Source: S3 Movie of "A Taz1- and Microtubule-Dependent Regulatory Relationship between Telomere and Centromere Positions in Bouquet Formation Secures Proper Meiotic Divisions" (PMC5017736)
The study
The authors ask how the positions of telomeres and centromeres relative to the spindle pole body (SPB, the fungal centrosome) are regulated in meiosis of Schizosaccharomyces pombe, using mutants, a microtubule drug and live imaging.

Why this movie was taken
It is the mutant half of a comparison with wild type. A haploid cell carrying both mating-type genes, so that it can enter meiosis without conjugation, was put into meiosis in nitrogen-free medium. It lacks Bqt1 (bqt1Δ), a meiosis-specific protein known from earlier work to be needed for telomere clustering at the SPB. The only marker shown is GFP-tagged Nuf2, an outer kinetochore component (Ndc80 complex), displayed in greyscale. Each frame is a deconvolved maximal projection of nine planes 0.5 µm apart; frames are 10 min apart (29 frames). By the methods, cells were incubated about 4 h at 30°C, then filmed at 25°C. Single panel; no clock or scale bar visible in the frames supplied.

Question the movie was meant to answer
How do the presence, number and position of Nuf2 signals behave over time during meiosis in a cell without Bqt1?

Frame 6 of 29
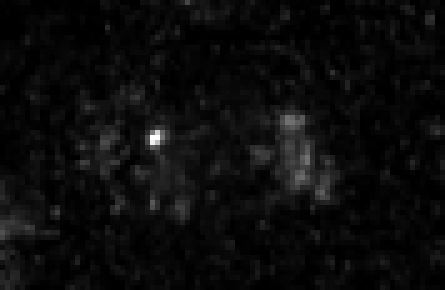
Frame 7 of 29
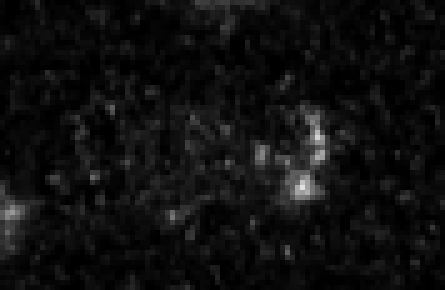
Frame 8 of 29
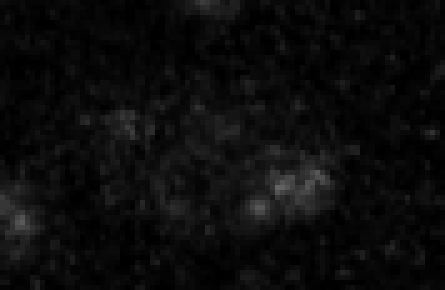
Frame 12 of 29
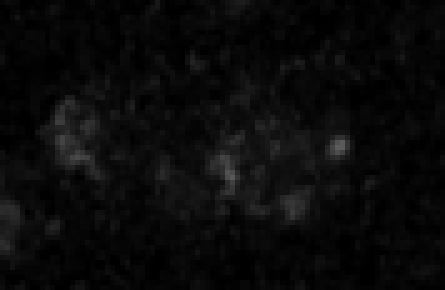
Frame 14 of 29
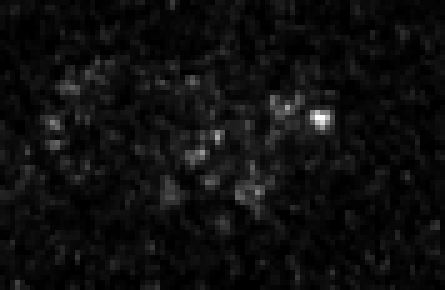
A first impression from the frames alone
Nuf2 disappears only briefly and returns at the SPB as a single focus without Bqt1. Seen: one bright focus through frame 6, a weak candidate spot in frame 7, nothing above the patches in frames 8-10, then one small persistent spot from frame 11 that is prominent by frames 14-15. According to the notes, the companion movie of this cell puts that spot beside the SPB, while the haploid wild type loses the focus for about three hours and regains it away from the SPB. Known: outer kinetochore loss normally accompanies centromere release, and telomeres take over the SPB. Inference: losing visible Nuf2 may not be enough to free centromeres. Either a residual inner-kinetochore or sub-detection Nuf2 link holds them when telomeres do not compete for the SPB, or they detach and are recaptured quickly.

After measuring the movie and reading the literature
Kinetochore protein fades briefly, returns at spindle pole
In one filmed yeast cell that cannot gather its chromosome ends at the spindle pole, a kinetochore protein fades from view for about 30-40 minutes and comes back beside the spindle pole; the source paper already plots such short gaps and pictures this very cell.

The decisive test cannot be run here: no movie marks centromeres together with Nuf2, so whether centromeres stay at the spindle pole body (SPB) while Nuf2 is unseen is untested. Everything below about the movie concerns one mutant cell and one wild-type cell.

In fission yeast, centromeres sit at the SPB before meiosis. In meiotic prophase telomeres take that place, outer kinetochore proteins such as Nuf2 leave, and centromeres come off. The first reader saw that without Bqt1 Nuf2 vanished only briefly and returned at the SPB.

The pixels agree. The Nuf2 spot beside the SPB stands 4.9-11.7 times the cell median in 6 of 6 frames 1-6, falls to 1.3-3.1 in frames 7-10, where 4-8% of random places in the cell are as bright, and climbs from 3.9 to 10.7 over frames 11-16. The SPB stays sharp, so this is not focus; the signal recovers, so it is not bleaching. The SPB had moved across the cell, and in 12 of 12 frames from 11 to 22 the brightest Nuf2 spot lies beside it. In the wild-type cell Nuf2 is gone from frame 3 to 20 and returns away from the SPB. S3 and S4 are the same cell, so there is no independent repeat.

The paper reports this. Its text says loss is delayed, return advanced and the gap shorter in bqt1 deletion cells. Fig 5A plots single cells, Fig 5D gives about 70 against 195 min (n=23 and 26), and Fig 5B shows this very cell with the returning dot at the SPB. One disagreement: the bar that best fits this cell has a gap of about 50-120 min, longer than the 30-40 min measured.

What remains is the inference that centromeres may stay attached without Nuf2. It is undecided. A spot at 20-50% of the earlier, clipped amplitude is needed to be seen, so 'absent' is a detection limit. I looked for a hidden remnant by stacking frames 8-10: a faint excess appeared (p 0.02-0.05), but it depends on frame 9, and 1 of 16 windows in the wild-type gap is as large, so I do not count it. Fig 4 does not call for the inference either, since SPB-located Nuf2 is at least as frequent as SPB-located Cnp1. Quick detachment and recapture, fitting the random SPB-centromere contacts cited by later work, or Nuf2 on a centromere-free SPB, as shown for taz1 deletion, remain possible.

Verdict: a real, correctly described observation, already plotted and pictured in the source paper; its added interpretation cannot be judged from these data.

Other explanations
(1) Full detachment, then recapture within 30-40 min: about 25%. For: no detectable Nuf2 in 3 of 3 frames 8-10; partial Cnp1 association is common (Fig 4B); later work speaks of random or residual SPB-centromere contact in such cells. Against: return is directly beside a SPB that had moved, with no off-SPB Nuf2 focus seen first; 10-min sampling cannot exclude it.
(2) Nuf2 returns to the SPB without a centromere: about 15%. For: Nuf2 at a centromere-free SPB in 13.1% of 358 taz1 deletion cells (Fig 3E); nothing in the movie marks centromeres. Against: shown for taz1, not for bqt1 deletion; this focus elongates and splits in frames 23-24, suggesting kinetochores were there by then, though not necessarily at frame 11.
(3) Defocus, bleaching or display scaling alone: under 5%. For: scaling differs per frame, frame 5 is also dim. Against: sharp SPB in the gap, within-frame ratio falls 4-7-fold, signal recovers.
(4) Only some centromeres stay and others leave: compatible with the best reading and with Fig 4B; untestable here.

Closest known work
Nearest, opened: PMC5017736 (source): same observation in the same cell; nothing new is left except the unasked question of attachment during the gap. PMC5674143 (opened at passages): about half of bqt1 deletion cells undergo successful meiosis due to random SPB-centromere contacts, citing Fennell 2015; no Nuf2 data. PMC8435293 (opened at passages): residual centromere-Sad1 interaction substitutes for telomeres in bouquet-deficient cells; no Nuf2 time course. PMC1899494 (review, opened at passages): Nuf2's NMS complex leaves in prophase while Mis6 stays, its removal frees centromeres, and it returns late; not bqt1 deletion. Not readable: PMC4332249 (Fennell 2015), PMC7682571 (Klutstein 2015), PMC1679682 (Hayashi 2006), not in the open collection; Asakawa 2005 not found by search.

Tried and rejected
Defocus (Sfi1 width unchanged), bleaching (signal recovers), display scaling (within-frame nulls). Residual Nuf2 at the SPB in frames 8-10: looked positive in a check, failed leave-one-frame-out and the wild-type windows in a check, so dropped as evidence. First SPB tracker picked a neighbouring SPB in frames 12-13; fixed in a check. SPB parking at one cell end in frames 8-16 (mean step 12 px against 38 overall) overlaps the gap but outlasts it; one cell cannot link them. Frame 7's weak spot and frame 9's patch at (240,145) not accepted as Nuf2 foci.

